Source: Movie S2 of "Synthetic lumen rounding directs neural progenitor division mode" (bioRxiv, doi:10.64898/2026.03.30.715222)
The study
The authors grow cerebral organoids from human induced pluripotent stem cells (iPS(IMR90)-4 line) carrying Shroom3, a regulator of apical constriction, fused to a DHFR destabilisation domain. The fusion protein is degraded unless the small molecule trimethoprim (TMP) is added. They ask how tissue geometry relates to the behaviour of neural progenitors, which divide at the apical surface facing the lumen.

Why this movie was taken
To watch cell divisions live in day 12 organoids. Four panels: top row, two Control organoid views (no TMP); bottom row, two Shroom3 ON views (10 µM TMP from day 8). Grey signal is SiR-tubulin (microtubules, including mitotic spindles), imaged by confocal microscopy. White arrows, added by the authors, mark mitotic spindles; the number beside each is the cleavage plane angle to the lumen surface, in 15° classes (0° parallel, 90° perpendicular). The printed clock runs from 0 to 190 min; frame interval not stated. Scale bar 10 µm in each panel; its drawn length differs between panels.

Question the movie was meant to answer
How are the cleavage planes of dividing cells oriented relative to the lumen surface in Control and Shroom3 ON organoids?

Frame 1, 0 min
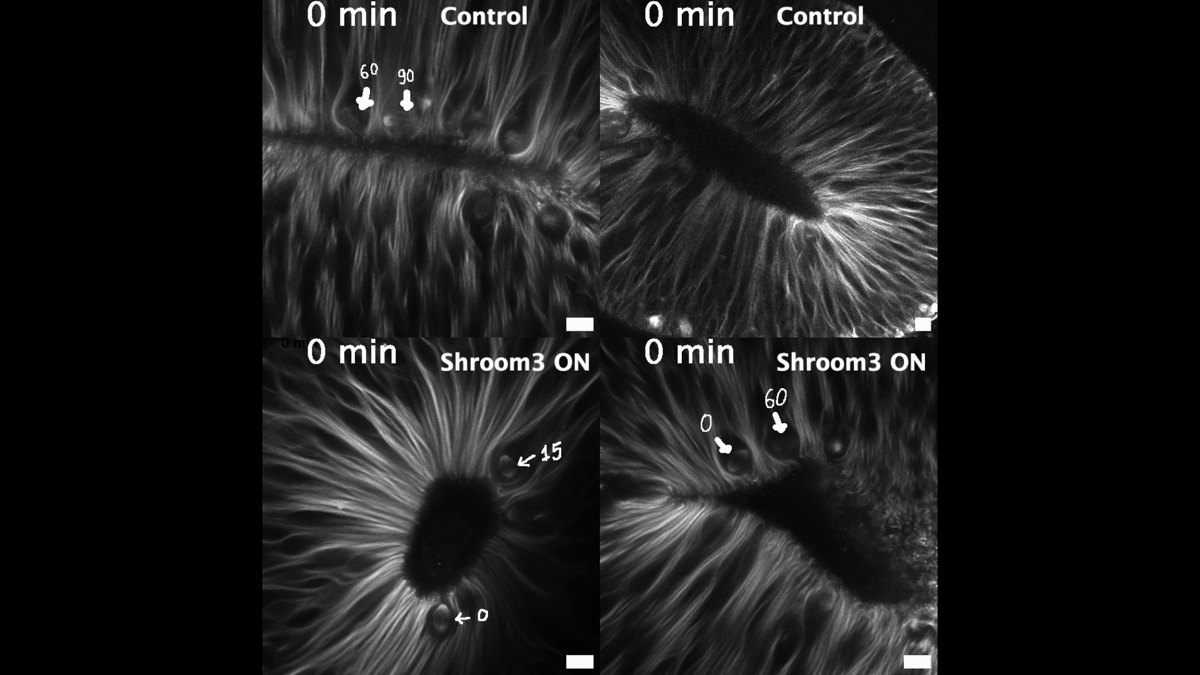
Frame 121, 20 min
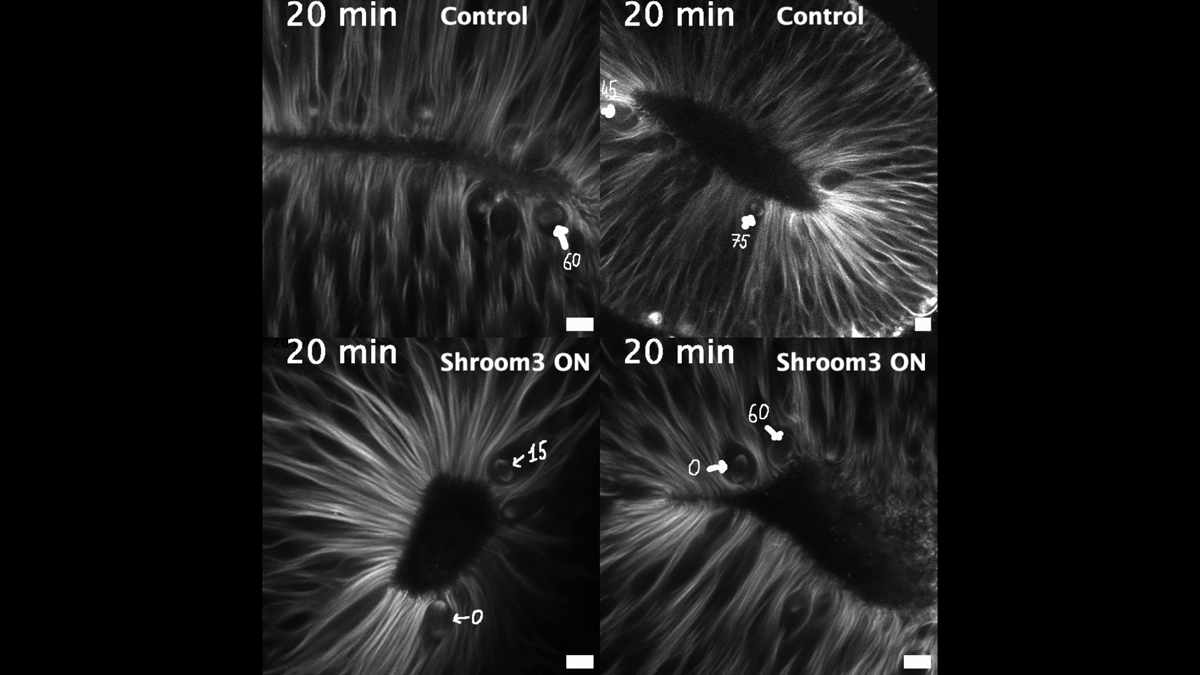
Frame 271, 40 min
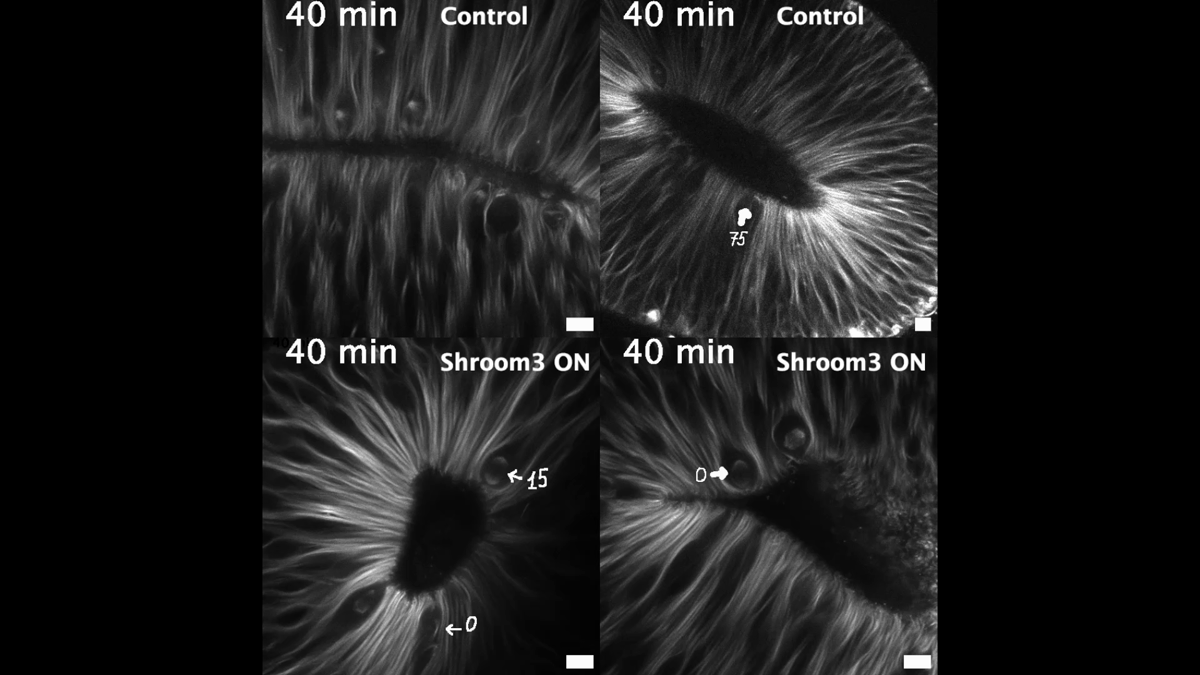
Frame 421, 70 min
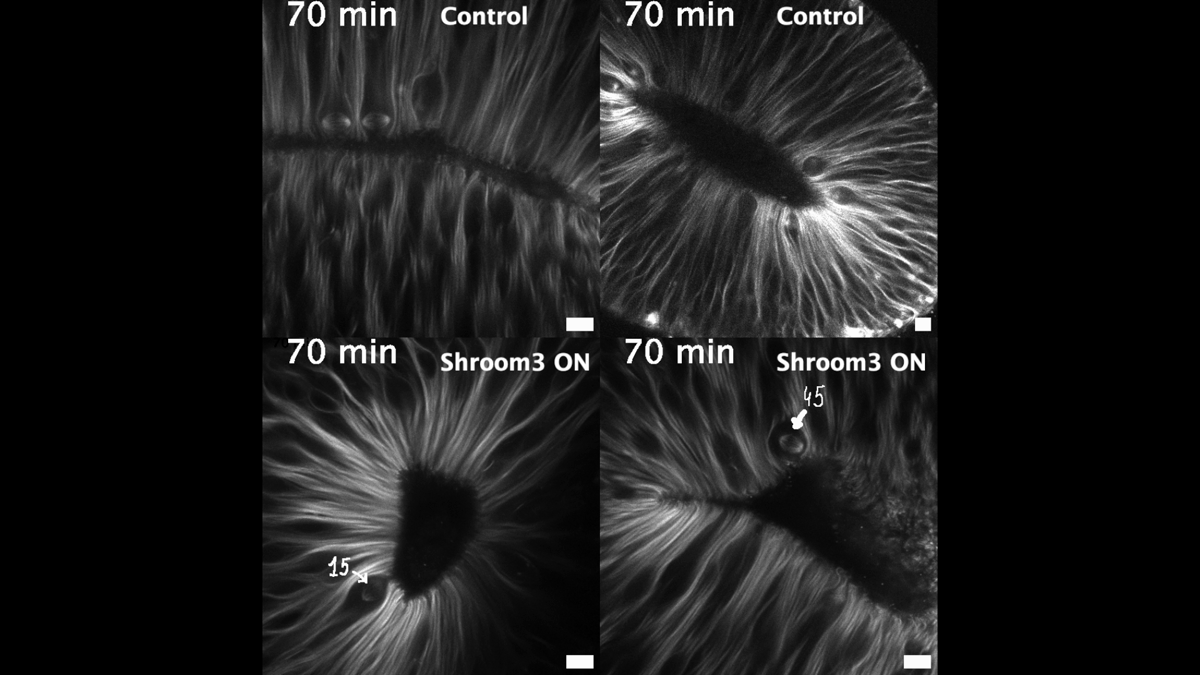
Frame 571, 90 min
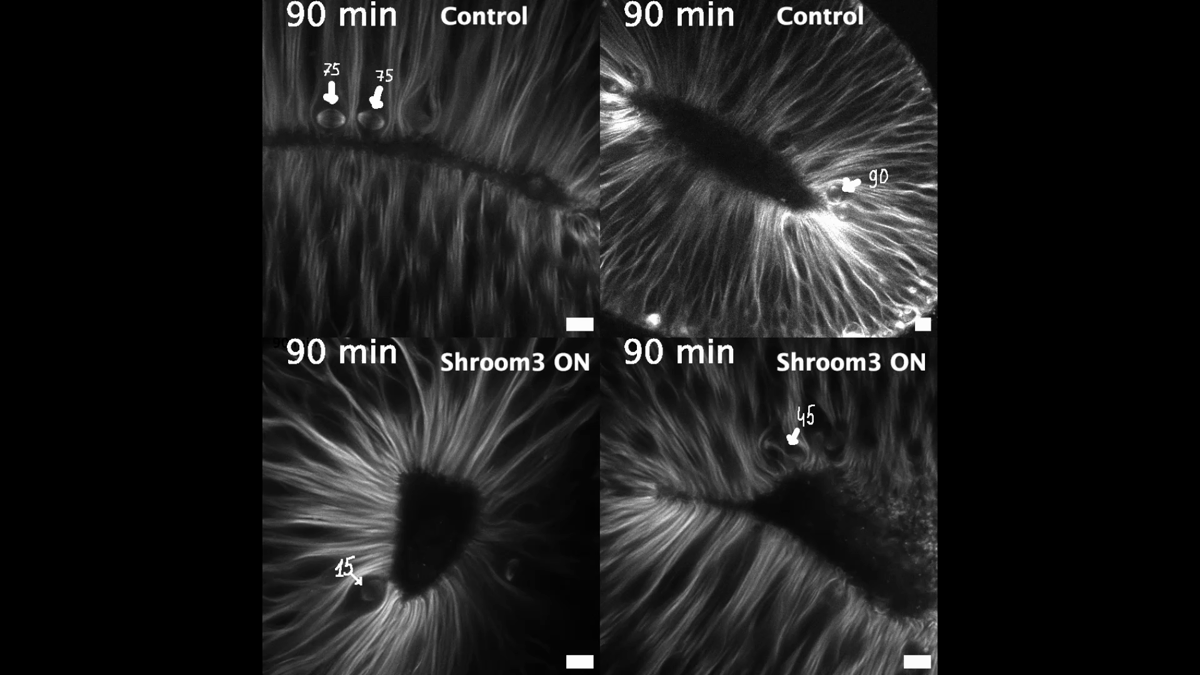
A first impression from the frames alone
Division plane seems to sort by local lumen geometry within the same TMP treatment. Seen: beside the compact lumen the classes are 0°, 15° and 15°. In the other Shroom3 ON organoid, the cell near the pinched, slit-like end is 0°, while the three near the opening of the lumen are 60°, 45° and 45°. All received the same TMP dose, so the drug alone does not account for the split. Inference: local apical shape, or a local difference in Shroom3 level, may tune spindle tilt. This comparison within one condition bears on geometry versus direct Shroom3 action better than the pooled Control/ON contrast does. It rests on seven cells in two organoids, so it is a lead only.

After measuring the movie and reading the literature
Division angle does not clearly follow lumen shape
In two Shroom3-treated brain organoids the seven hand-labelled division angles differ but do not line up with how curved the nearby lumen wall is, and two of the seven labels could not be reproduced; in another movie one lumen of two with Shroom3 switched on by light hints that its curved ends host flatter cleavage planes.

The tests that would settle this finding, 3D division angles and Shroom3 level in the same cells, cannot be run on this movie. What follows uses 2D views.

Shroom3 constricts the lumen-facing ends of neural progenitors. The source paper argues that the resulting rounder lumens tip divisions toward horizontal cleavage. The first reader asked whether, under the same TMP dose, angle follows the local shape of the lumen.

All seven labels are as reported: 0, 15, 15 around a compact lumen and 0, 60, 45, 45 along a tapering one, from 20 images ten minutes apart. Five of seven fit the spindles I can see. Both 0-degree cells are convincing and the first 45 is really tilted, although its value runs from about 40 to 70 depending on the wall used. The 60 shows no two-pole spindle, and the last 45 looks closer to horizontal cleavage in its one usable frame. The tissue on that side may be cut obliquely.

Wall curvature at the compact lumen overlaps that of the pocket holding the oblique cells, and the 0-degree cell of the tapering lumen sits at the slit mouth, where the wall bulges slightly inward. Across seven cells the trend runs opposite to the idea (rho +0.40 to +0.62, not significant). One low cell among four is weak evidence, and the paper's pooled data already span all classes.

Movie S4 is a fairer test and partly goes against my reading. In one illuminated elongated lumen (n=14), five of six end cells are at or below 45 degrees, against two of eight flank cells (rho about -0.7 with position; weaker for near-lumen cells and before outline correction). Pooling all 57 cells also favours a curvature effect, and Controls lean the same way without significance. But the test was chosen after seeing the labels, without correction for many p values. On a nearly flat illuminated wall two of four mid-wall cells are 15; its other two low cells lie near the wall's end. In two Control lumens four of six end cells are 90. The Shroom3 signal was higher at the tips, but the fit was poor.

The paper states the general idea but pools angles; I found no plot against local curvature, position or Shroom3 level. The nearest opened papers link cell shape to division angle in skin and curvature to mitotic apical area in neuroepithelium.

Conclusion: labels seen; sorting by geometry not shown in this movie; cause untested. What remains is a lead from one lumen: curved ends against flanks, needing 3D angles and many lumens.

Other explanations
1. Local lumen curvature tunes spindle tilt (about 15%).
For: one Movie S4 illuminated lumen, n=14, rho -0.71 with axial position (p 0.004); 12 cells within 20 um of the lumen, -0.64 (p 0.026) by position, -0.37 (p 0.24) by 20 um curvature; tips against flanks p 0.03. ON pooled within view, n=27, p 0.002-0.012; Movie S4 all, n=37, p 0.000-0.007. Two of the low cells on the nearly flat S4 wall lie near its end, which would fit.
Against: wrong sign in Movie S2 (n=7; also all 20 Movie S2 cells, p 0.66-0.77). Two of four mid-wall cells on the flat S4 wall are 15. The elongated-lumen result was weaker before I corrected its outline (rho -0.49 to -0.20; ON pooled p 0.025-0.21), was chosen after seeing the labels, and about 27 p values were computed without correction. Control ends: 45, 90, 90 in one lumen (rho +0.18) and 90, 90, 0 in another (rho -0.44, p 0.24).
2. Local Shroom3 level (about 5%). Not measurable in Movie S2. In Movie S3, in what I judge by shape to be the same elongated bud, ring signal was 1.2-1.4 times higher at the tips, in the direction this rival predicts; but the ellipse misses the upper wall and the upper flank is faint. Inconclusive.
3. Reference-surface and oblique-section artefact as sole cause (about 5%). For: checks. Against: A1 and B1 do not depend on it.
4. Lumen width. Judged by eye only, not measured: the 0 cell is near the narrow mouth, but the wide compact lumen also gives 0-15.

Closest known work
Nearest: the source preprint 10.64898/2026.03.30.715222 (opened): the same idea at condition level.
PMC6592681 (opened, passages): in mouse epidermis, cell height:width ratio and crowding, varying by region, correlate with division orientation. Differs: stratifying skin, cell shape rather than lumen curvature, no Shroom3.
PMC10570144 (opened, passages): mitotic apical area of neuroepithelial cells depends on tissue curvature. Differs: area; no division-angle result in the passages read.
PMC7342018 and PMC12179144: search openings only, not opened (wing disc mechanics; Hedgehog and spindle angle in cerebral organoids).
Left as new: only the end-against-flank comparison within one lumen, seen in one lumen. Six searches showed no title or opening about cleavage angle against local lumen curvature in brain organoids.

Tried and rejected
Automatic outlines leaked at the elongated Movie S4 lumen and were replaced using a hand-drawn region limit; both results are reported. The compact-lumen outline also leaked on its dim right side in some frames and was not redone, so the curvature of A1 and A2 is approximate. Outlines of Control A, the flat ON wall and the B 0-degree cell were hand-drawn. Cell positions and label readings are mine and were read once; two label pairs in the Movie S4 lumen may each be one cell (dropping one of the 45s was not tested; dropping the outermost 45 and one 75 gives rho -0.51 to -0.70). Tip cells 27 and 34 um from the outline may not be at the in-plane surface. The Shroom3 ring comparison was rejected as a test because the fit was poor. Pooled Spearman across views is not evidence, as views differ in scale, outline method and condition. Movie S1 (lumen reconstructions, no divisions) not opened.

